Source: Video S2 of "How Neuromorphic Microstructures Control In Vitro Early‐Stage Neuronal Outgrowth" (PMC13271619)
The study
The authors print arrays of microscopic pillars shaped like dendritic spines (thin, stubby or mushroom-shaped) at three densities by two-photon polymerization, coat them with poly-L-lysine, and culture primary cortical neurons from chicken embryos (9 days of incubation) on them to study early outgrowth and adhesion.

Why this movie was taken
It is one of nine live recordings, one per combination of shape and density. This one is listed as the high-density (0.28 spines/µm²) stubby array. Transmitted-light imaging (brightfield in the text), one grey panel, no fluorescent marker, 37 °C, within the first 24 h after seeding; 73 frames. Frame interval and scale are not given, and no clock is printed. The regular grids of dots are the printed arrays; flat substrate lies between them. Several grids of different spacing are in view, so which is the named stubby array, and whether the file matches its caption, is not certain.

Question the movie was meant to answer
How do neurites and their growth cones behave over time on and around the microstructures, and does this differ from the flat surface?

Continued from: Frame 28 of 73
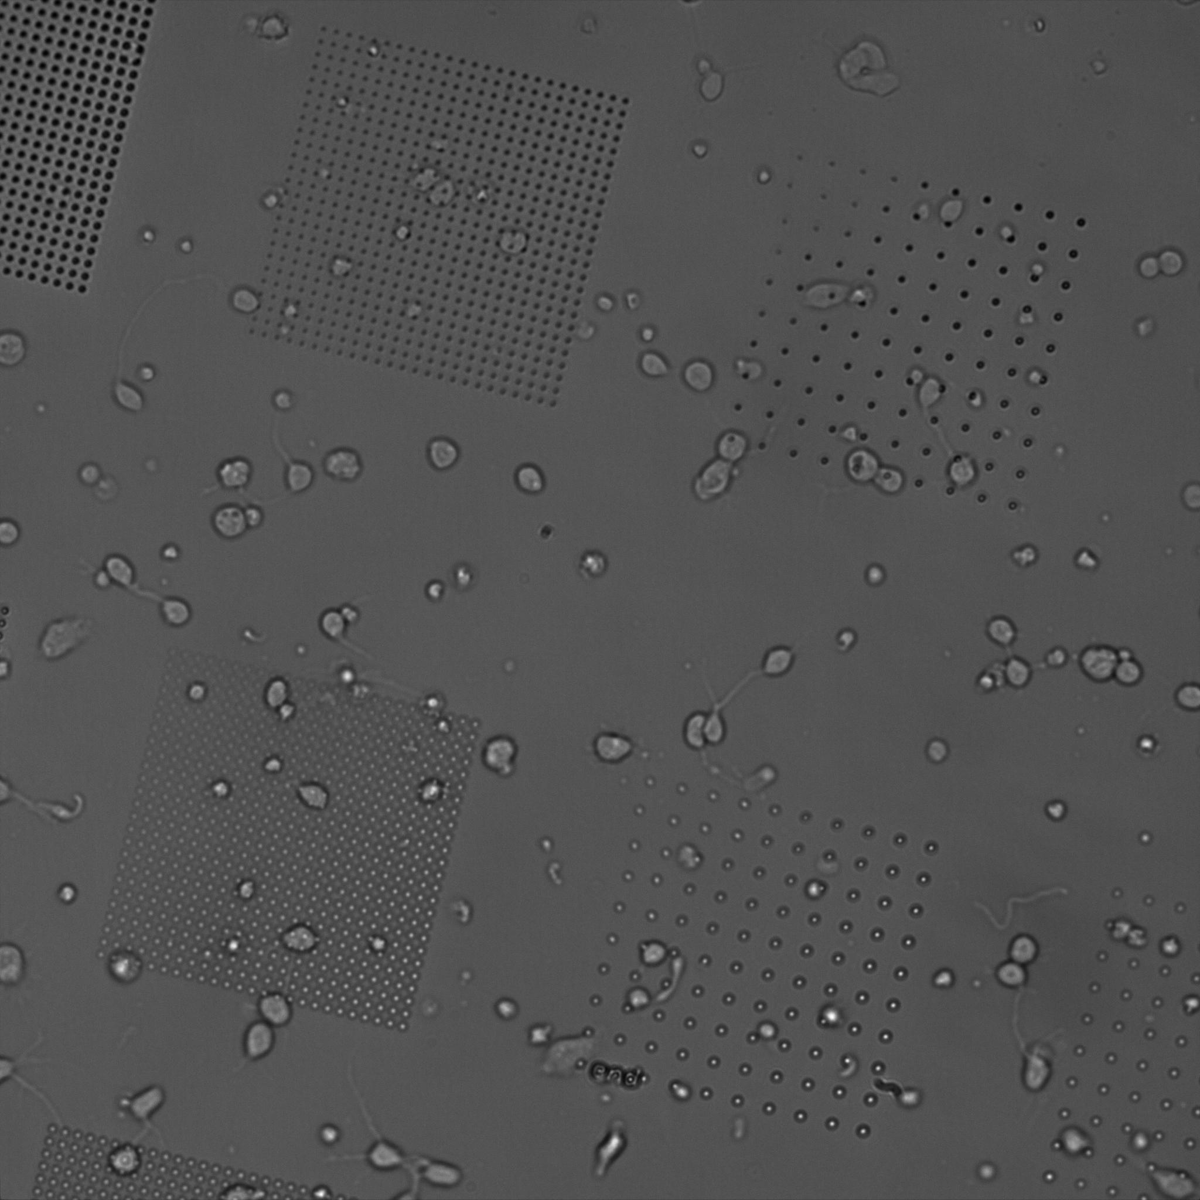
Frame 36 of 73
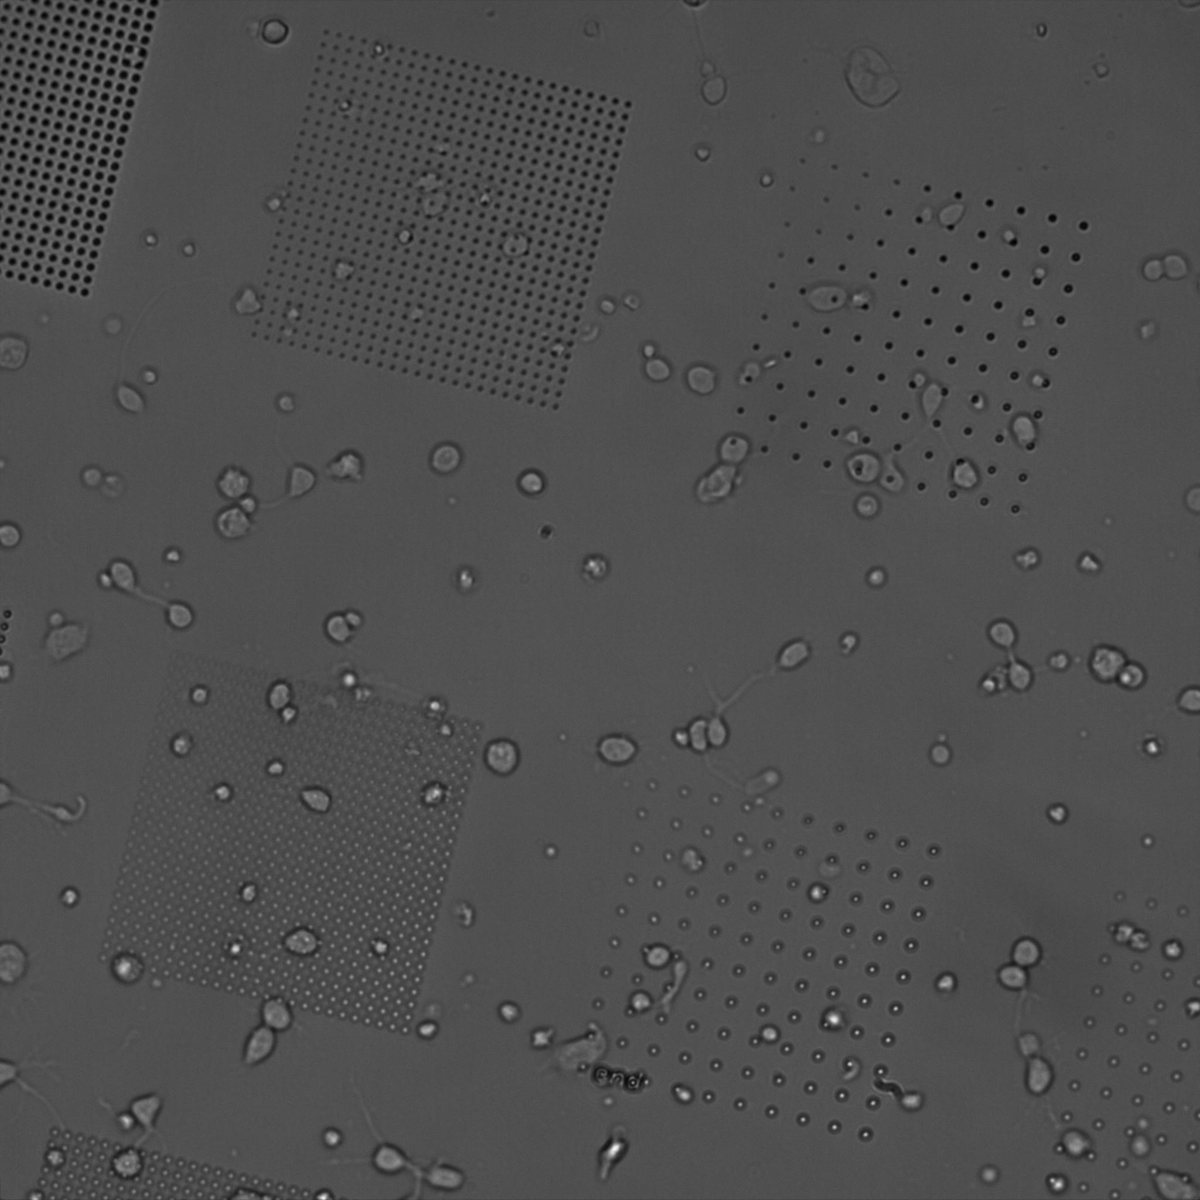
Established bridges are shortening, stretching and multiplying, while unlinked tips still come and go. In the upper-right sparse array, a small oval soma near the lower edge turns teardrop-shaped and joins, by a new neurite, the soma that already has a bridge to the lumpy cell, so one neuron among the pillars now holds two links. The soma captured by the twin cells' upper neurite moves outward by about a tenth of the separation and elongates along the bridge, as expected of a gripping cell that stretches the shaft. Left of the lower dense array, the linked pair has instead come about a tenth closer than at the start along a thicker bridge, fitting net contraction. Another body joins the twins early and stays, a further probable capture.

Other polarity is lost: the soma fringed with filopodia is a smooth oval, and the cell above the lower dense array shows its process only faintly, through retraction or defocus. Left of center, the second process below the upper dense array persists toward a small body between the lumpy neighbours. The soma at the upper dense array's corner is now angular, possibly gripping pillars or the nearby neurite. The top cluster has become a flatter, more compact patch.

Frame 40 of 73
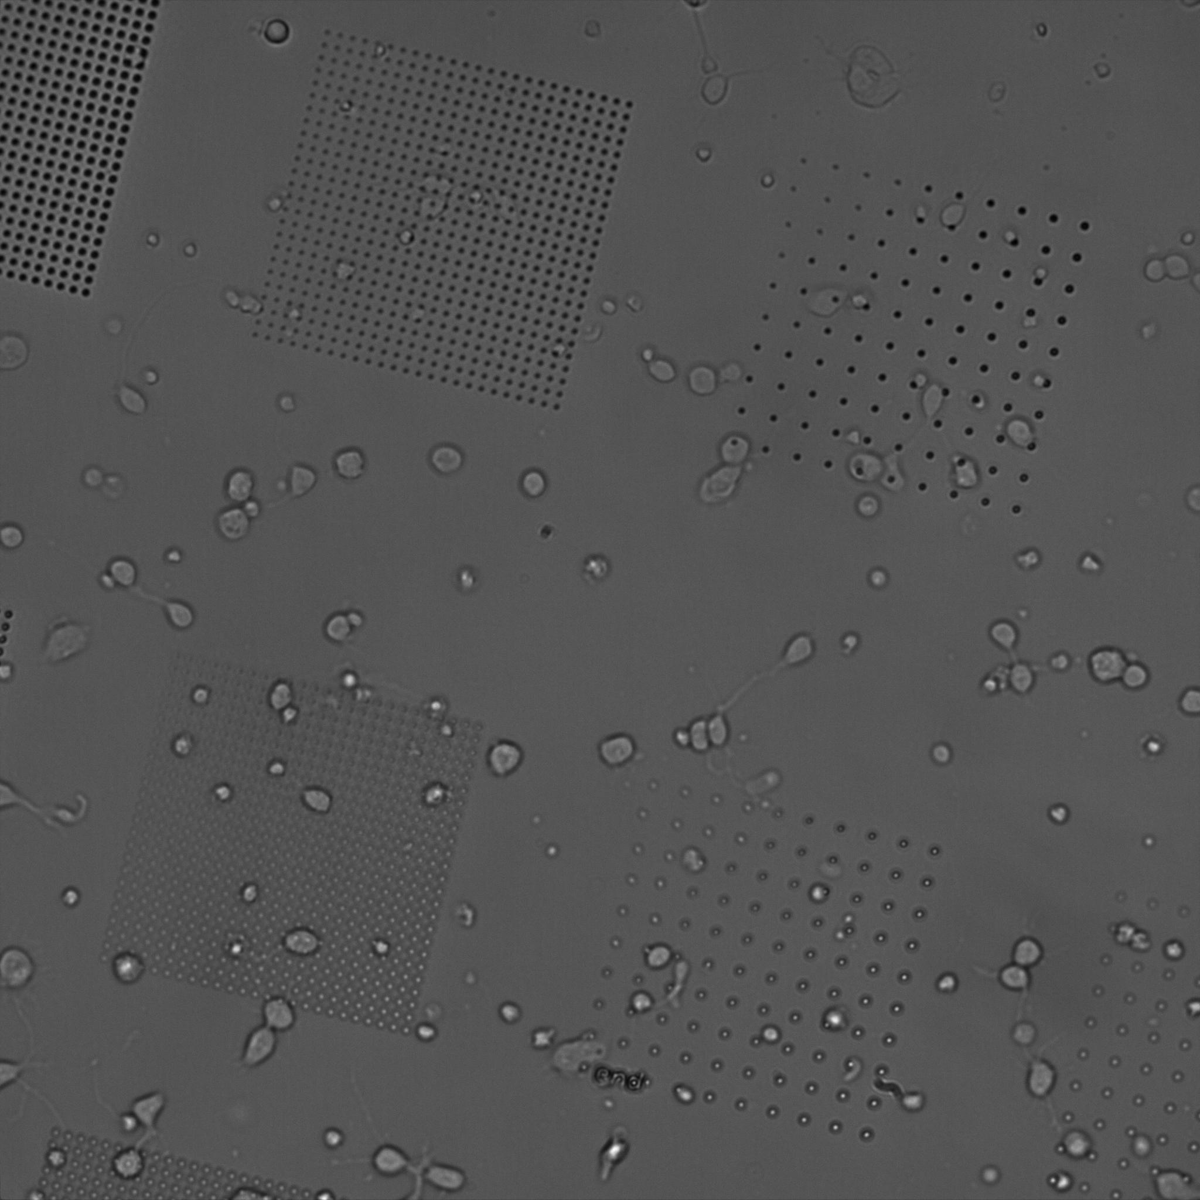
Neurons are now sprouting extra neurites from cells already linked, so outgrowth is shifting from single bridges to multipolar branching. In the pair above the lower-right bridge, the lower cell extends a process away from the bridge that lengthens stepwise, fitting actin-driven advance. Along the same bridge, the small body separates from the soma below while staying in line with the connection, probably a cell or swelling shifted by tension. The lone soma near the top shows a clearer side process and fine processes below, and beside the triangular neuron near the lower left a curved process lengthens from a small attached body.

The twin cells' upper bridge holds, but the slender strand below them now curls close to the somata, suggesting slackening or partial retraction. The angular neighbour right of the linked cell, below the upper dense array, rounds up late, a reversible loss of spread edges. In the upper dense array, the large round soma leaves its place within one step, and a pale, flattened soma appears about one soma-length away beside the touching pair; it is probably the same cell, moved and spread between the pillars rather than lost. The corner soma alternates between round and lobed, favouring blebbing.

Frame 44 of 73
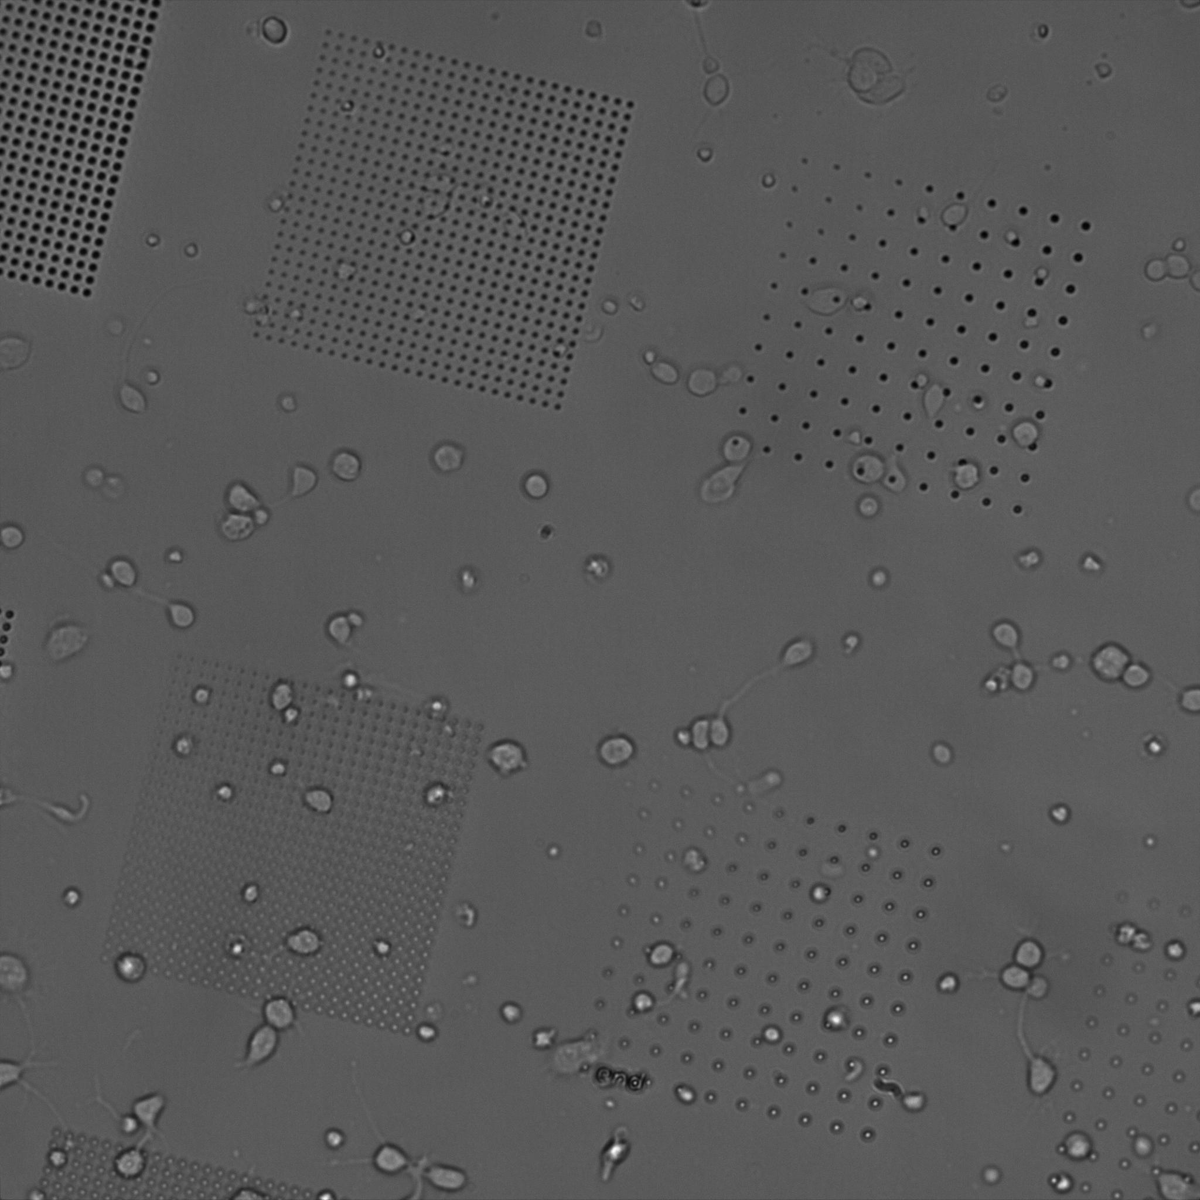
The body on the bridge beside the lower-right sparse array has moved to the pair above, in one abrupt step, and then stays docked there. The shaft remains continuous behind it and later looks thicker. This corrects my earlier idea of a swelling: the body is probably a separate, weakly attached cell or fragment, pulled up as a stretched tether recoiled or contracted. Steady neuronal migration would probably take several frames. The persistent shaft suggests that the bridge has its own anchors at both somata.

Below the twin cells, the curled strand straightens early and then holds, running to the faint elongated body at the array's edge, which suggests renewed tension. Near the right edge, the soma beyond the lumpy cell's partner again reaches a fine process to it, a contact seen faintly before. In the upper-right sparse array, the older link to the lumpy soma is no longer visible while the soma above keeps its shape, so even contacts held for many frames can fail among pillars.

At the upper dense array's corner, the lobed soma breaks up into small bodies by the last frame, through violent blebbing or fragmentation. On the lower dense array, the oval soma's branched process to the edge pair is clearer.

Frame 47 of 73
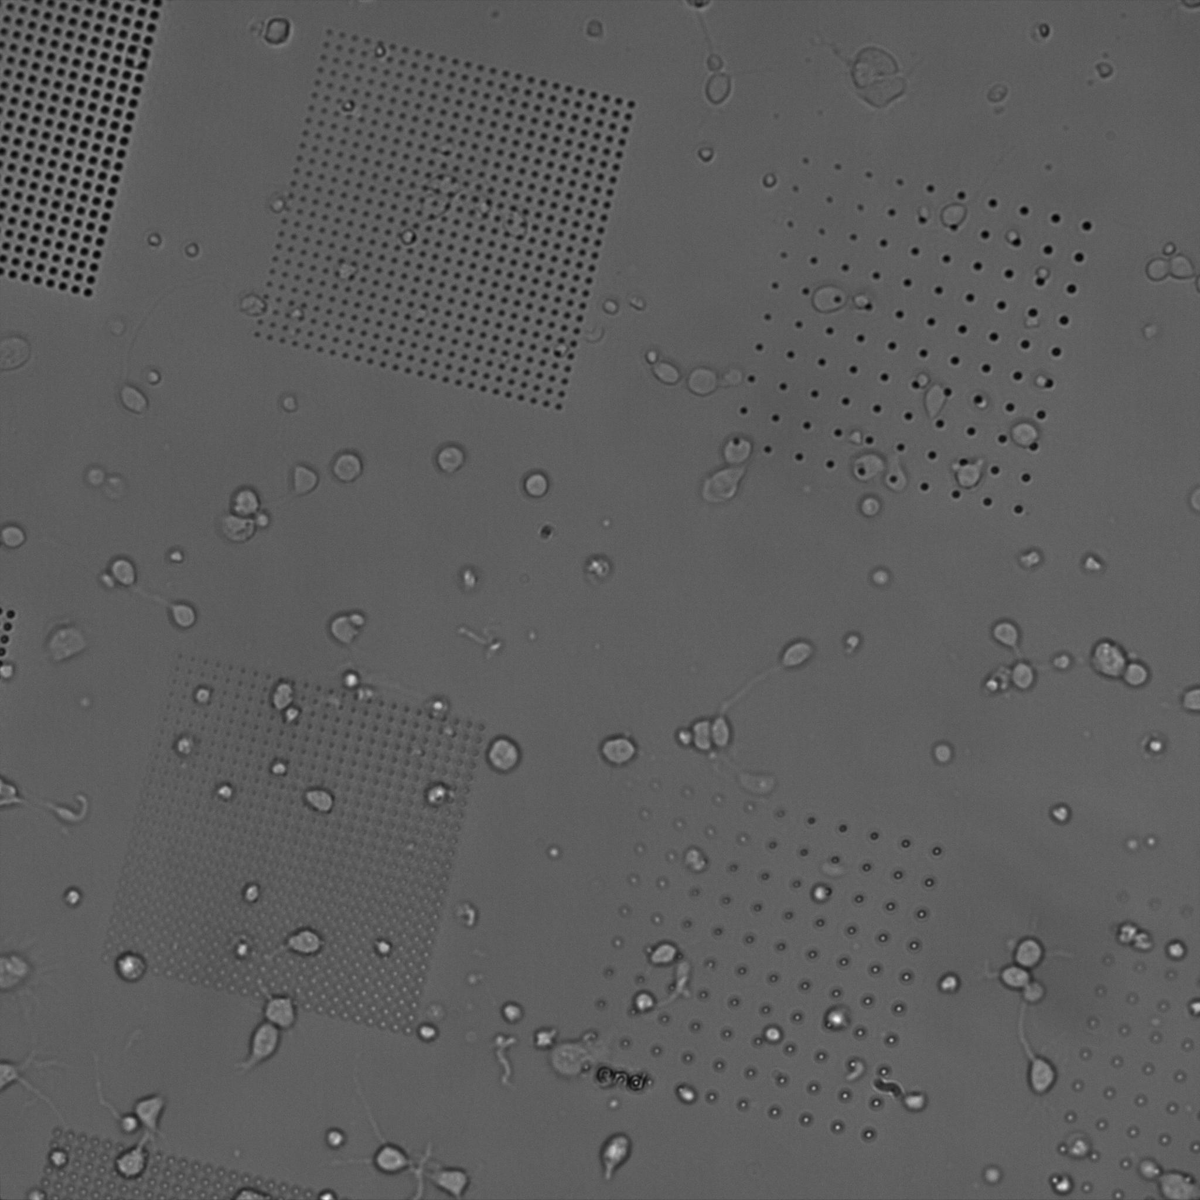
Weakly anchored tips are giving way while the load-bearing bridges hold. Below the upper dense array, the linked cell's thread toward the lumpy neighbours is still visible early and becomes very faint at the end, by thinning or defocus. The fine contact near the right edge shortens back toward its soma, as expected of an exploratory process. The angular soma beside the lower dense array rounds up over successive frames, and a tapered cell in the upper-right sparse array becomes oval. Both changes fit cortical actomyosin tension exceeding weak edge adhesion.

The twins' upper bridge and the one beside the lower-right sparse array persist, the latter with its docked body still in place. The twins' lower strand now curves toward a broader end body lying closer to them, suggesting lost tension or shortening. At the upper dense array's corner, the small bodies have drawn together again into one rounded soma, so the cell had blebbed or contracted reversibly rather than fragmented.

Protrusion continues elsewhere: on the lower dense array the oval soma's process between the pillars stays distinct, and at the lower edge the right-hand cell of the three-way junction turns angular and points away from it. The spindle-shaped cell near the lower edge becomes a smooth oval with a tapered tail. New loose filaments appear abruptly and are probably drifting fragments.

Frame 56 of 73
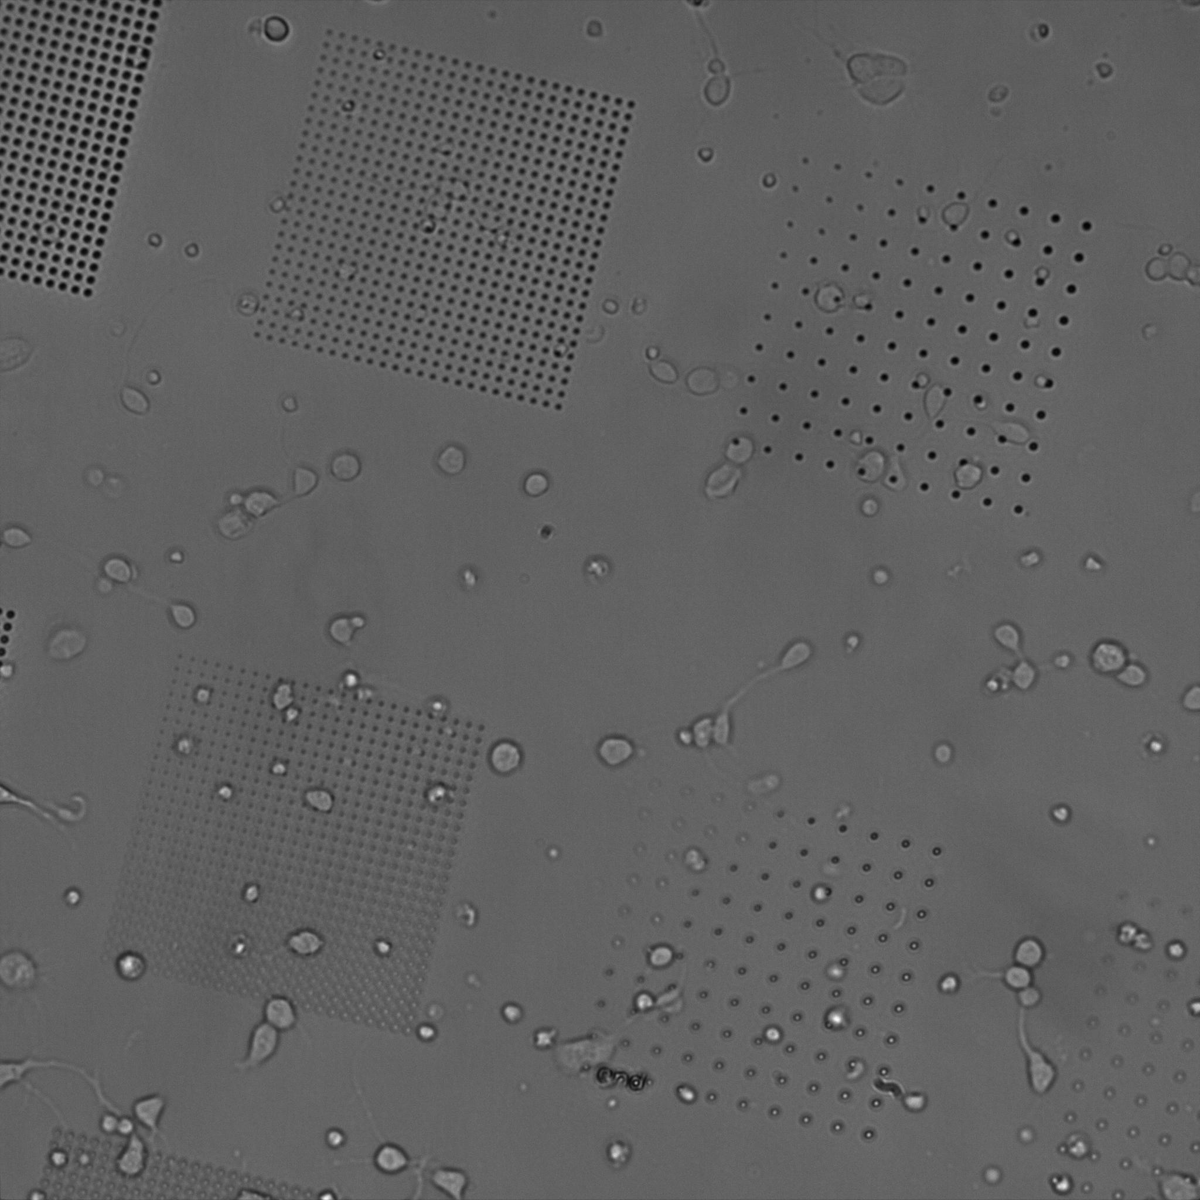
Two neurites have met and fused into a load-bearing shaft. Near the lower left, a branch from the neuron at the edge reaches across to the curved process beside the triangular neuron; they touch about a third of the way through the interval, and one step later a single thicker, arching neurite runs through to the small bodies. Contact followed at once by thickening fits adhesion that lets microtubules and membrane enter. The soma on the lowest dense array beside these bodies is then drawn into a teardrop along its own link, so it both holds and pulls among dense pillars. In the upper dense array, the touching pair's main process now spans about six pillar spacings.

Below the upper dense array, the process to the lumpy neighbours is clear again early on, and the nearer neighbour tapers and shifts along its line. The captured soma and the lower soma of the lower-right bridge have also become teardrop-shaped, fitting actomyosin pull on anchored shafts. In the upper-right sparse array, a round soma becomes spindle-shaped and sends a process toward the linked soma. Left of the lower dense array, the older pair bridge is thinner and longer than before, as if yielding. The tailed cell at the lower edge is now a small, granular body, probably dying.

